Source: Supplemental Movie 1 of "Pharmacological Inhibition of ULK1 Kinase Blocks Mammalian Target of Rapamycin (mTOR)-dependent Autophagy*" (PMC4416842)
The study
The authors test small molecules that inhibit the protein kinases ULK1 and ULK2 in vitro, including MRT68921, and ask what they do to autophagy in mouse embryonic fibroblasts (MEFs).

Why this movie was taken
To follow LC3-labelled structures live, with and without the compound. The cells are ULK1/2 double knock-out MEFs stably re-expressing ULK1 and GFP-LC3 (green; LC3 is a protein that attaches to forming autophagosomes). From the file order this is the wild-type ULK1 movie; a companion movie uses an M92T mutant ULK1, and the frames do not print which form is present. Four panels: top left, complete medium (ctrl); top right, complete medium plus 1 µM MRT68921 (ctrl+68921); bottom left, starvation medium (EBSS); bottom right, EBSS plus 1 µM MRT68921 (EBSS+68921). Live fluorescence microscopy at 37 °C, one image every 30 s; the printed clock runs from 0 to 87 min. The length of the scale bar is not stated for the movie.

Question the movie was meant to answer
How does the GFP-LC3 signal change over time in each medium, and does MRT68921 alter the timing, number or appearance of any GFP-LC3 structures?

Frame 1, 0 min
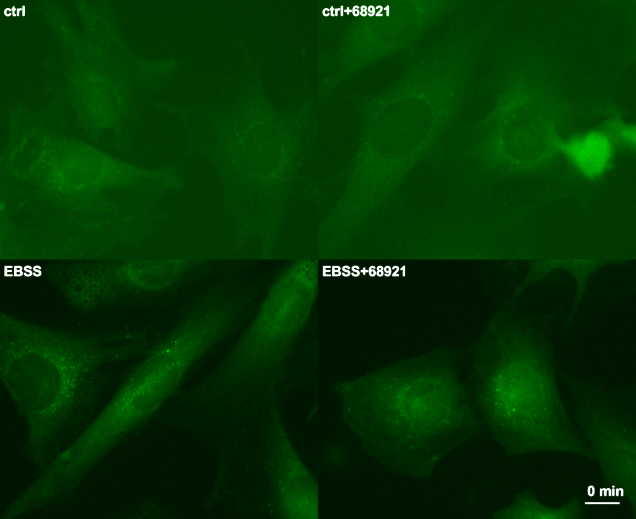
These fibroblasts carry GFP-LC3 in two pools: a soluble form spread through cytosol and nucleus, and a lipid-bound form that concentrates on autophagosome membranes and appears as puncta. From other work, amino acids keep mTORC1 active, and it holds the ULK1 complex in check. Starvation in EBSS lifts that brake, and ULK1 then activates the VPS34 lipid kinase complex and other factors that start and expand the phagophore. LC3 joins the growing membrane and largely leaves once the autophagosome closes, matures and fuses with lysosomes, so a punctum count reflects both formation and clearance. Because ULK1 is the only ULK1/2 kinase here, MRT68921 tests whether its activity is needed to start these structures, or to complete them.

At the start, most LC3 is still diffuse. Fed cells, with or without compound, hold only fine, faint puncta near the nucleus, consistent with low basal autophagy. Both EBSS groups already have clearer perinuclear puncta, including the inhibitor-treated cells, so initiation is not visibly blocked yet; these may predate the drug's action. Cells vary: one starved cell is packed with round compartments that exclude GFP-LC3, probably vacuoles or lipid droplets. Background differs between panels, so each group's change over time will be more informative than its brightness.

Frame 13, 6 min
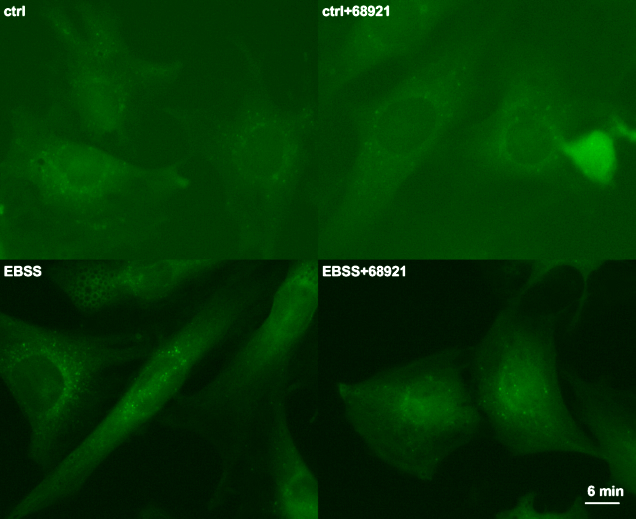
Starvation has not yet visibly raised LC3-positive membrane in the cells with active ULK1. In the elongated EBSS cell, puncta shift and sharpen beside both ends of the nucleus, but their number barely changes over these six minutes, and the same is true of its left neighbour. A lag is expected if the ULK1 complex must first be released from mTORC1 and then build phagophores. With EBSS plus MRT68921, puncta persist but thin out slightly in both cells, and the brightest ones in the right-hand cell fade. That could mean existing autophagosomes mature while fewer replacements start, but a focus change could do the same, and the interval is too short to call a block.

Both fed groups still hold only fine puncta, slightly clearer now. One fed control cell shows a separate process: a large ring at its margin shrinks within about two minutes and vanishes by 3 min, and small LC3-excluding vacuoles are visible nearby by 6 min. This is probably a circular dorsal ruffle closing into macropinosomes, with soluble GFP-LC3 simply filling the thicker ruffle, rather than a giant autophagosome.

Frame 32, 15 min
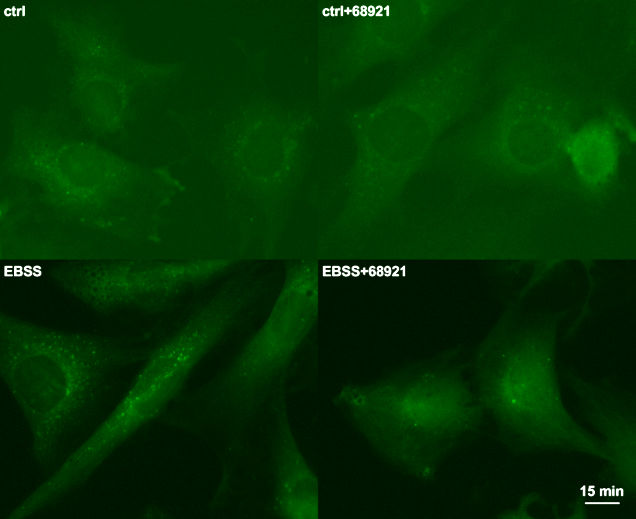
Starvation and kinase inhibition now pull the two EBSS groups apart. With active ULK1, starved cells begin adding LC3-positive membrane from about 12 min: by 15 min puncta in the elongated cell have roughly doubled and crowd both sides of its nucleus, and they spread through the cytoplasm of its left neighbour, so formation is probably outpacing clearance. With MRT68921, the fine puncta thin out further, as if existing autophagosomes mature while few new ones start, though focus still contributes. Yet one new structure does form: a juxtanuclear punctum in the right-hand cell appears at about 12 to 13 min and brightens to the most conspicuous spot by 15 min. It could be a phagophore or a cluster; its persistence will help distinguish a stall from normal turnover.

In the left inhibitor-treated cell, LC3-excluding vacuoles appear at the tip from about 9 to 10 min and number several by 15 min, and smaller ringed ones form at another corner of the same cell. They are probably macropinosomes outlined by cytosol. Fed cells retain sparse puncta. One fed control cell pulls back a margin, leaving bright patches along its edge, probably cytosol-filled thick edge rather than autophagosomes. The compact bright fed cell under MRT68921 broadens and dims, probably because it is spreading and thinning, not losing GFP-LC3.

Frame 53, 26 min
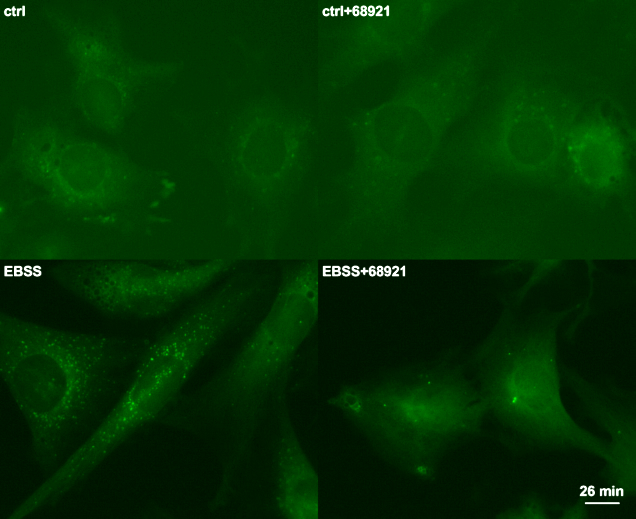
Starved cells with active ULK1 are still accumulating autophagosomes, and the response now extends across neighbouring cells. Discrete puncta rise by about half around the nuclei of the elongated cell and its left neighbour and appear among the vacuoles of the upper cell, while the right-hand cell gains only a few. The build-up suggests that formation still outpaces clearance, with cells differing in onset or rate.

With EBSS plus MRT68921, puncta stay few, but the juxtanuclear one stays in place for all 11 minutes and ends brighter and elongated or doubled. From other work, LC3 normally leaves its ER cradle within about 3 to 5 min in these fibroblasts, but under MRT68921 it stays for over 20 min and the structure grows [PMC7652397]. This favours a stalled structure still recruiting LC3, though clustering remains possible. A second spot appears above it at about 26 min and a few small ones in the left cell, so initiation is probably not fully blocked. At that cell's tip, one vacuole comes to dominate a group of smaller ones, probably by macropinosome fusion, while the small rings at its other corner brighten.

Fed controls gain LC3-excluding vacuoles but few puncta, and the bright patches at one retracting margin persist. Under MRT68921, the spreading fed cell now shows bright perinuclear spots, some perhaps simply revealed as it flattens.

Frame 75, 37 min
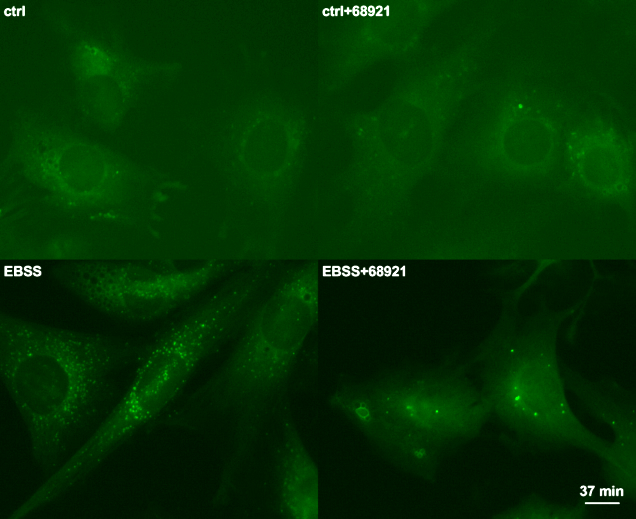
With ULK1 inhibited, the cells now show fewer but brighter and longer-lasting LC3 structures rather than simply losing them. In the right-hand EBSS plus MRT68921 cell, the juxtanuclear punctum has persisted for about 22 minutes, the spot above it lasts from about 26 min, and others appear on the far side of and below the nucleus from about 31 min. By 37 min a second juxtanuclear spot sits beside the first. The left cell also gains a few discrete spots. Fed cells share this: one treated cell gains a spot above its nucleus by 31 min that then brightens in place, and the compact cell beside it keeps its perinuclear spots. This weakens the idea that few starts alone explain the low count. Some structures still form, then probably stall while they keep recruiting LC3, although clustering or failed clearance remains possible.

The left inhibitor-treated cell's tip vacuole shrinks into a compact, brighter-rimmed ring with small neighbours, and the rings at its other corner move inward. These are probably condensing macropinosomes; LC3 conjugated to their membrane is possible.

With active ULK1, puncta in the left starved cell have already levelled off and those in the elongated cell rise only slightly, so clearance may now be approaching formation, while the right-hand cell still gains puncta. Fed controls change little.

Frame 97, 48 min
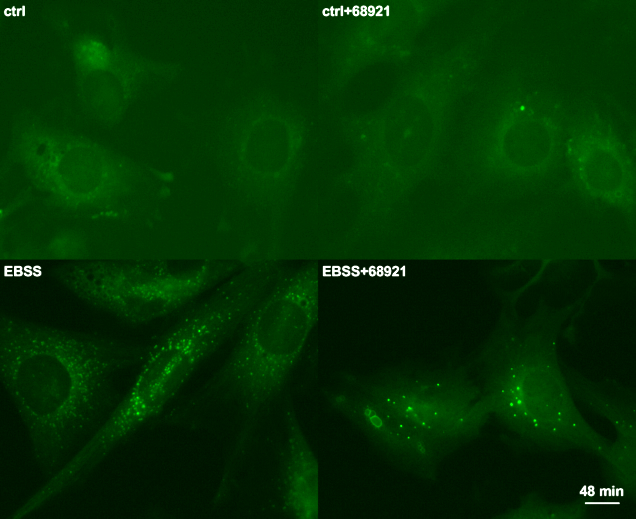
Cells starved under MRT68921 are now accumulating LC3 structures, so inhibiting ULK1 has not stopped them from starting. The left cell goes from a few discrete spots to about twenty, and the right-hand cell roughly doubles its spots on both sides of its nucleus, with at least three bodies now making up its juxtanuclear group. The rise is steep from about 37 to 44 min and most spots are still there at 48 min, although sharper focus may reveal some. Slow initiation with failed maturation or clearance would let long-lived structures build up like this. Stalled phagophores fit, but blocked fusion with lysosomes is not excluded.

The left cell's tip vacuole moves inward with a brighter rim, and a smaller neighbour acquires a bright rim by about 42 to 45 min; a chain of small rings from the other corner moves inward too. A rim that stands out while the nearby cytosol does not brighten strengthens the case for LC3 conjugated to single endosomal membranes, which in other systems bypasses the ULK complex [PMC11361636].

With active ULK1, the elongated starved cell stays near plateau while its right-hand neighbour gains perinuclear puncta. In fed cells, the drug-treated bright spot persists, while control puncta stay faint.

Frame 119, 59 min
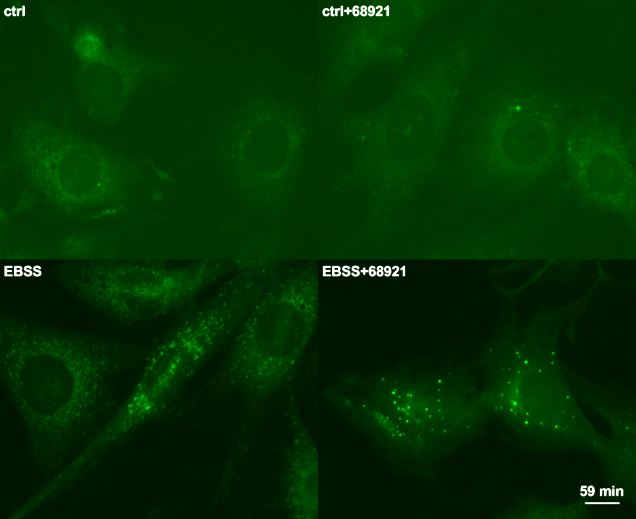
Starvation keeps driving new LC3 structures despite MRT68921, and they are still not being cleared as fast as they appear. The left-hand EBSS plus inhibitor cell gains roughly a third to two thirds more discrete puncta over these 11 minutes, mostly around its centre. The right-hand cell redistributes its spots more than it adds any, with new ones above the nucleus while the juxtanuclear group thins, so some movement or loss continues. One punctum below its nucleus settles at about 55 min and brightens in place. The rise supports slow initiation plus stalled maturation, but LC3 alone cannot separate open phagophores from unfused autophagosomes.

In the left cell, the rimmed vacuole and its smaller neighbour stay intact side by side as they move toward the cell centre, but their rims dim steadily. LC3 is probably leaving an endosomal membrane that itself survives, although focus could contribute.

With active ULK1, the elongated starved cell is at or slightly past its peak, its puncta gathering at both nuclear poles, while its right-hand neighbour still gains fine puncta. The fed, treated cell keeps its bright spot; one fed control gains a single faint perinuclear body, consistent with basal autophagy.

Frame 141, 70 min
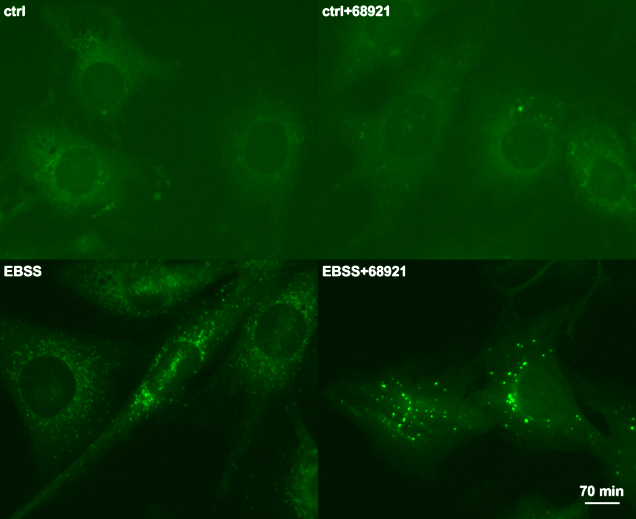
Under MRT68921, starved cells keep adding LC3 structures and now also gather those they have already made. In the right-hand cell, the juxtanuclear group that had thinned re-forms from about 62 min into a tight, bright cluster beside the nucleus, with a chain of spots above it. The left cell's faint and bright puncta together rise by about a third, drawing toward the middle. Inward gathering probably reflects dynein transport, which in other cells carries closed autophagosomes; phagophores are usually tethered to the ER. That keeps unfused autophagosomes in play alongside stalled phagophores, and clustering could explain part of the brightening. By contrast, the punctum below the right-hand nucleus stays put and grows brighter, as stalled ER-bound structures do under this drug in other work [PMC7652397]. The left cell's paired rings go on fading but are still visible at 70 min, so LC3 leaves that endosomal compartment slowly.

Starved cells with active ULK1 hold near their plateau with dimmer puncta, consistent with formation balanced by clearance. The fed, treated cell's bright spot persists with a few faint companions. In the control, the single faint body disappears by about 65 min and a sharper punctum appears nearby from about 67 min, as expected of basal turnover.

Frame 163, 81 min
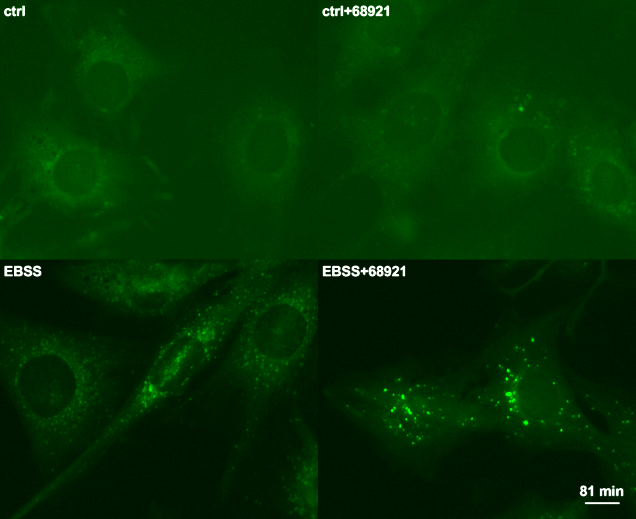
Only the starved cells with active ULK1 look near steady state. The elongated cell keeps a dense population of fine puncta while drawing more of them into compact clusters at the two nuclear poles. Transport of autophagosomes toward perinuclear lysosomes would do this, with turnover balancing formation. Its neighbours' puncta dim slightly, from clearance, bleaching or focus.

With EBSS plus MRT68921, the structures stay bright and the right-hand cell is still gaining them, about a third more over these 11 minutes, while it keeps its juxtanuclear group and the chain above it rearranges. The left cell packs its puncta more tightly toward the centre, so fewer can be told apart and a true loss cannot be excluded; its old vacuole rings are nearly gone. The punctum below the right-hand nucleus has now barely moved for about 25 minutes and has grown, as a stalled structure held at the ER might, whereas the gathering puncta behave more like mobile autophagosomes. The retained pool may therefore be mixed, and LC3 alone cannot sort it.

The fed, treated cell's bright spot also persists, though dimmer. One fed control punctum at the edge of a nucleus also lasts through the interval, so a single long-lived spot in complete medium is not by itself a drug effect. Other faint control puncta change little or thin slightly.

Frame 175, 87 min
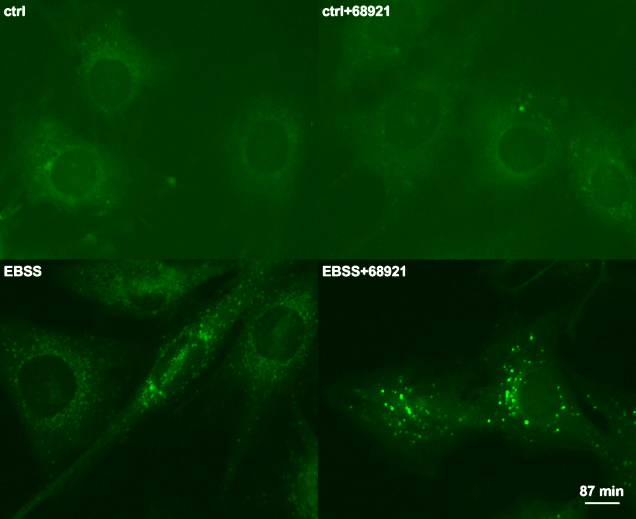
Starved cells under MRT68921 keep their bright LC3 structures to the end, still moving some of them. In the right-hand cell, the juxtanuclear cluster loosens from about 85 min into a column of separate bright spots along the nucleus, while the left cell's central puncta stay tightly packed. The juxtanuclear signal began as one persistent spot but is now a changing group of separate bodies. The punctum below the nucleus still hardly moves, after about half an hour in one place, so a mixed pool of stalled, ER-held structures and mobile, unfused autophagosomes remains plausible.

With active ULK1, starved cells hold their fine puncta and polar clusters, consistent with balanced formation and clearance. The fed, treated cell's bright spot also persists, while the control's nuclear-edge punctum dims after about 81 min. A diffuse patch in the treated cell's neighbour moves inward and fades by about 84 min, probably a collapsing ruffle filled with soluble GFP-LC3. Overall, the inhibitor alters the timing, brightness and lifetime of LC3 structures without abolishing them; whether closure or fusion fails needs other markers.

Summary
In these fibroblasts, LC3 moves from a soluble pool onto autophagosome membranes when starvation activates ULK1, and it leaves as those membranes mature and are degraded (known from other work). Starved cells with active ULK1 already had fine puncta at 0 min, changed little for about 9 min, then added many from about 12 to 26 min. They levelled off cell by cell, the left cell near 26 min, the elongated cell near 40 min and the right-hand cell near 55 min. Puncta then gathered at the elongated cell's nuclear poles, consistent with formation balanced by clearance. Starved cells given MRT68921 first lost fine puncta, keeping only a few by 15 min, but a lasting juxtanuclear spot formed at about 12 to 15 min. From about 31 min, and steeply from 37 to 44 min, they accumulated bright, long-lived structures. The left cell peaked near 70 to 75 min, while the right-hand cell was still gaining at 81 min. Fed controls kept sparse, faint puncta, while one fed, treated cell held a bright spot from about 31 min and its compact neighbour kept perinuclear spots. The inhibitor therefore probably delays initiation and impairs maturation or clearance.

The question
Largely answered for timing and appearance. MRT68921 delays the LC3 response to starvation by roughly 25 min and replaces many fine puncta by fewer, brighter ones that persist. A few are clearly broad, but most are no wider than untreated puncta at this resolution. In complete medium the effect is weak: one fed control punctum also lasted about 20 min, so the single bright spot in a treated fed cell is only suggestive. Each panel has few cells, and focus, bleaching, saturation of the brightest spots and different starting states limit counts. In the companion movie, which the file order makes the M92T mutant, starved cells given the drug gain puncta from about 15 to 22 min, with no initial loss and with brightness nearer that of untreated cells. That supports ULK1 as the target, in line with reported M92T rescue [PMC7652397]. In related fibroblasts, MRT68921 held LC3 on omegasomes for over 20 min, with growth, low mobility and reduced flux [PMC7652397]. This movie alone cannot show whether phagophores fail to close or autophagosomes fail to fuse.

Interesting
First, inhibited starved cells respond in two phases, losing fine puncta by 15 min and gaining bright ones mainly after about 37 min. ULK1 protein may still scaffold a slow start without its kinase activity: elsewhere kinase-dead ULK1 still allowed LC3 structures, whereas cells lacking ULK1 and ULK2 formed very few [PMC7652397]. Residual kinase activity is the alternative. Confidence is moderate, because focus also changed. Kinase-dead ULK1 filmed live, ATG13 phosphorylation over time and z-stacks would test this.

Second, one inhibited cell forms vacuoles at two corners from about 10 min. Their rims brighten to a peak near 42 to 45 min as they move inward; the largest pair stays intact, fading slowly and still faintly visible at 70 min. LC3 may be conjugated to, then removed from, single endosomal membranes. Confidence is low to moderate, with one cell. Fluorescent dextran and an ATG16L1 mutant lacking WD40 function would test it.

Third, retained structures differ in mobility: one below a nucleus stays in place from about 55 to 87 min and grows brighter, while others cluster and disperse. Stalled, ER-held structures may coexist with unfused autophagosomes. Confidence is low to moderate. Tracking with DFCP1, WIPI2, syntaxin 17 and lysosome markers, plus electron microscopy, could separate them.

